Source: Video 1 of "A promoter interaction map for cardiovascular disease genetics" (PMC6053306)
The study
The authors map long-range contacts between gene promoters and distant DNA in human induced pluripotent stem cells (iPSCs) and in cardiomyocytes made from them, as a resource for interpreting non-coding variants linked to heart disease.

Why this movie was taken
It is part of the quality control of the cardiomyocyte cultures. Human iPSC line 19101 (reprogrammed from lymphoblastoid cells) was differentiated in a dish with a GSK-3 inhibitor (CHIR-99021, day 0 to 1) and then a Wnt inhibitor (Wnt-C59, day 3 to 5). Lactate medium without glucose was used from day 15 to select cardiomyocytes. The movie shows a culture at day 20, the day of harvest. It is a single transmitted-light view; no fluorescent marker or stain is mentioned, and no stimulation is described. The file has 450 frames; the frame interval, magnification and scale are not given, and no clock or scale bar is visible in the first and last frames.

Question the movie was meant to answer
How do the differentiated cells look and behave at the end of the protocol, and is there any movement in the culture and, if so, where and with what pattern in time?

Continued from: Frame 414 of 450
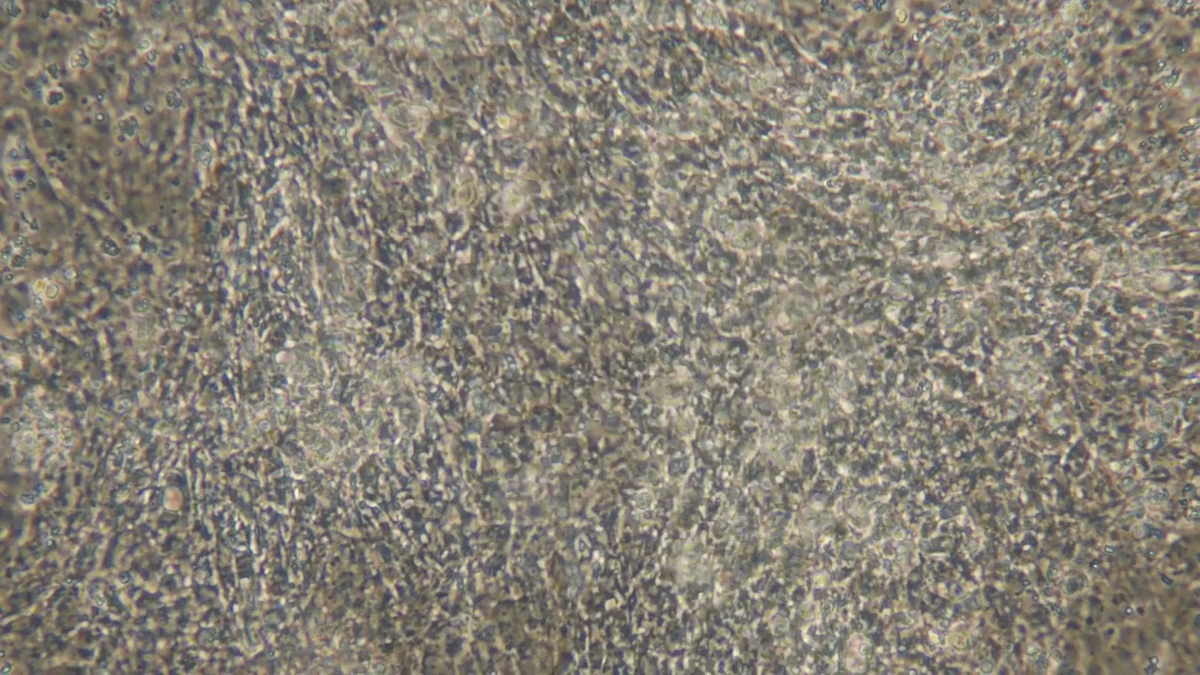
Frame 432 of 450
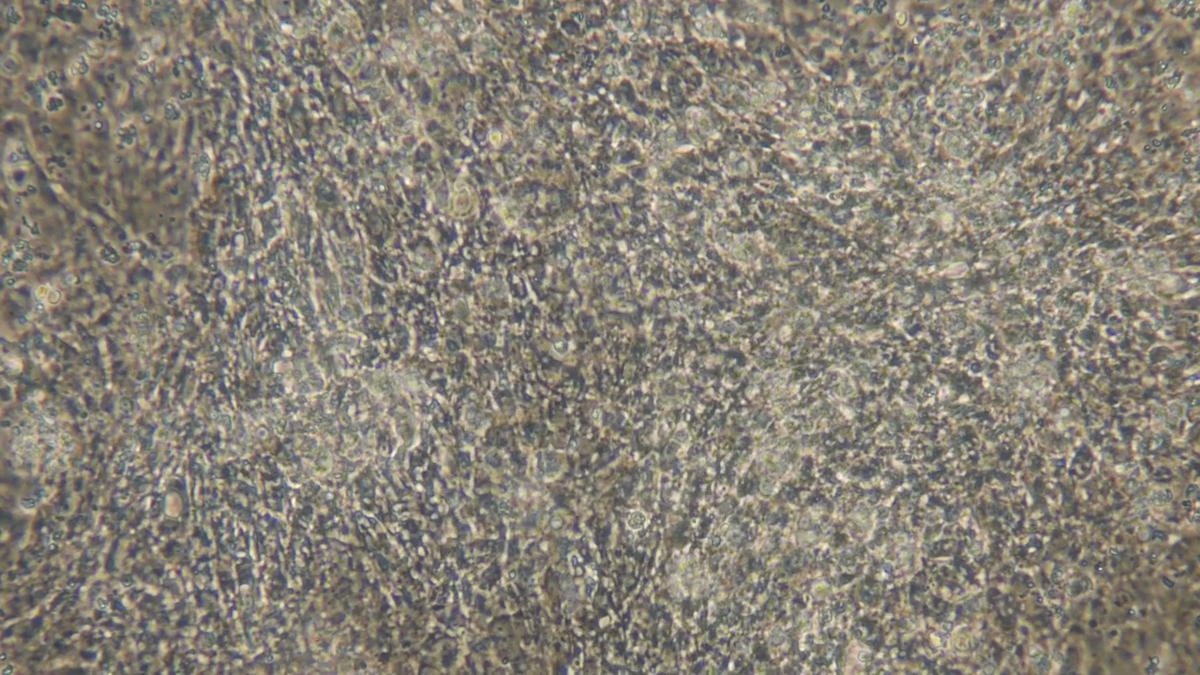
The cardiomyocytes relax from their sixteenth beat, and the last stage is still under way at frame 432. By frame 417 the main-axis shift has collapsed, but the small refractile body sits toward the right half of the sheet. It moves part of the way back by 420 and is near home by 423 to 426. The dark-rimmed structure returns from faint to clear over the first steps, as the pale rounded cell lower in the centre fades.

Lateral displacement at 417 is uneven: the refractile body is further off than the bright round cell above it, while a small ringed cell to its right, at about the same level, hardly moves sideways. The tissue between body and ringed cell must therefore be briefly compressed. Cardiomyocytes there, which shorten or hold tension late, could be the source of the sideways pull, although neighbours could also squeeze it passively.

From about 427 the opposite swing carries the central cells away again, furthest near 430, and at 432 it is returning. The compressed right half lengthens before the left half does, so the centre is probably drawn toward cells that are still short.

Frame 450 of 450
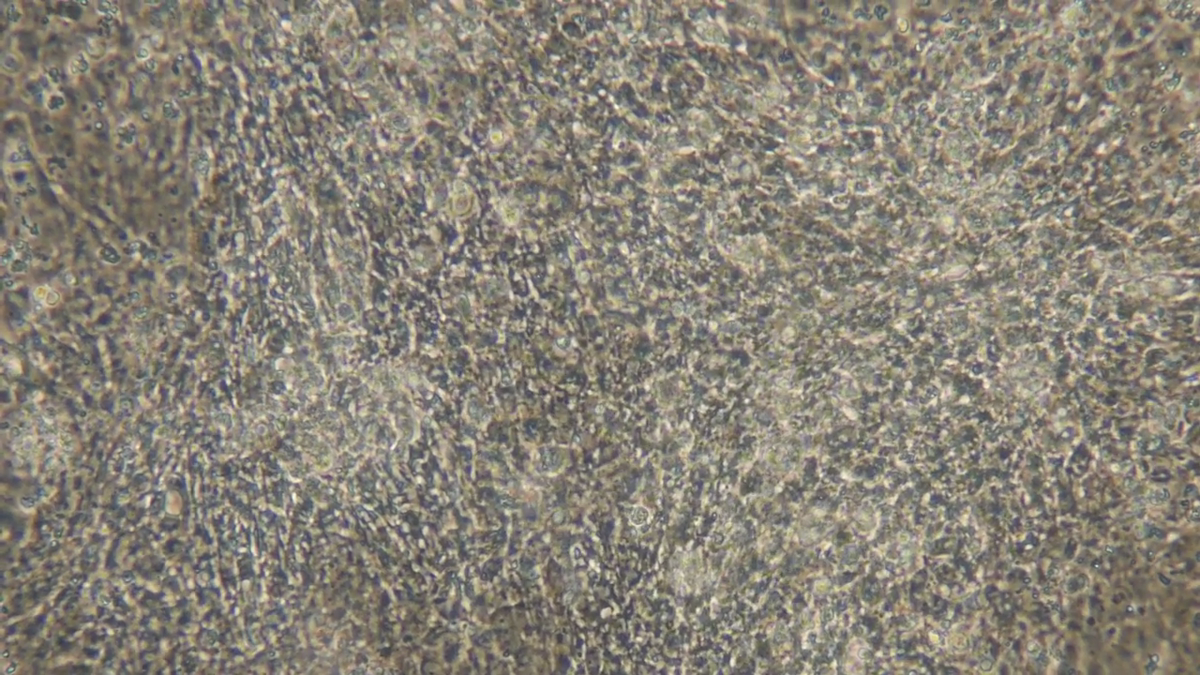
The cardiomyocytes deliver the predicted seventeenth beat and are still partly contracted as the movie ends. The previous swing is over by about frame 434, the sheet is quiet to 439, and contraction begins at 440. By 441 the bright round cell and the small refractile body have moved along the main axis and toward the right half. At 444 the refractile body has lost its main-axis shift but still sits to the side, and it is nearly home by 450. Right-half cells are still drawn in then, much as at frame 1, so the final frame falls in the slow part of relaxation, before the opposite swing.

All seventeen onsets are 26 or 27 frames apart, with no extra or missed beat. By day 20 this culture therefore contains spontaneously contracting cardiomyocytes, probably coupled and driven by one dominant pacemaker. Pooling the beats, the upper and middle centre begins to move about a frame before the left and right edges; that could reflect conduction or simply a stronger pull there. The quieter margins show that movement is uneven, but passive pulling prevents it from measuring cardiomyocyte purity. The true beat rate and the conduction path remain unresolved.

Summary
Human iPSC-derived cardiomyocytes beat spontaneously within a confluent, elongated sheet. Seventeen contractions begin at frames 14, 40, 67, 93, 120, 146 and so on to 440, always 26 or 27 frames apart (mean 26.6), with no dropped or extra beat and no loss of amplitude. Each onset takes about two frames. Central cells then recoil quickly along a sideways loop (for example 360 to 369), but the layer as a whole stays partly contracted, with tissue in the right half drawn in. About 14 to 20 frames after each onset comes a second, slower movement, in which central cells swing opposite to the beat (furthest near 31, 57, 83 and 110) and return. Only the last four or five frames of each cycle are still. The movie begins and ends in the slow part of relaxation.

A pacemaker group probably drives each beat, gap junctions spread excitation, calcium triggers sarcomere shortening, and calcium removal permits relaxation; none of these steps is seen directly. Round cells ride passively, and focus changes suggest brief tissue lifting or tilting. The resting layout is unchanged at the end, apart from a small drift shared by the whole view.

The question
The movie answers this partly: clearly on appearance and movement, not on cell identity or real rate. At day 20 the cells form a dense, uneven layer of aligned streams with scattered refractile, probably dead, cells (frame 1). The central sheet moves furthest (rest at 13 and 39; displaced at 254 and 360; fast smear at 226), and the left margin moves less than half as far. Each cycle has a fast contraction, a slow partial relaxation, a final swing and a short rest. This supports functional cardiomyocytes. It cannot give purity, because passive cells are pulled along, nor beats per minute, because the frame interval is unknown.

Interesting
1. The second movement is probably uneven relaxation. Tissue in the right half, compressed during the beat, lengthens about three frames before the left half in every measured beat, and the centre is stretched between them. Human iPSC cardiomyocyte monolayers on rigid plastic or glass show similar multiphasic motion despite uniform action potentials (PMC9299844). I am confident of the order and fixed delay, moderately confident of the cause; a delayed contraction or aftercontraction is not excluded. Calcium or voltage imaging with traction mapping would separate these, as would replating on a soft gel.

2. Central cells recoil along a sideways loop in every beat (for example 229, 310, 363, 417), while tissue right of centre is most compressed, by about 6% in area at its strongest. Cells there may shorten later or for longer, or anchoring may be uneven. I am confident of the path and moderately confident of uneven mechanics. Strain maps combined with calcium imaging and patterned substrates would test this.

3. The left margin and far right edge move less, and start about a frame later than the upper and middle centre. They may hold non-cardiomyocytes, later-activated cardiomyocytes or firmly anchored ones. I am confident of the difference, not its cause. Faster voltage imaging followed by troponin T and connexin 43 staining of the same field would distinguish them.

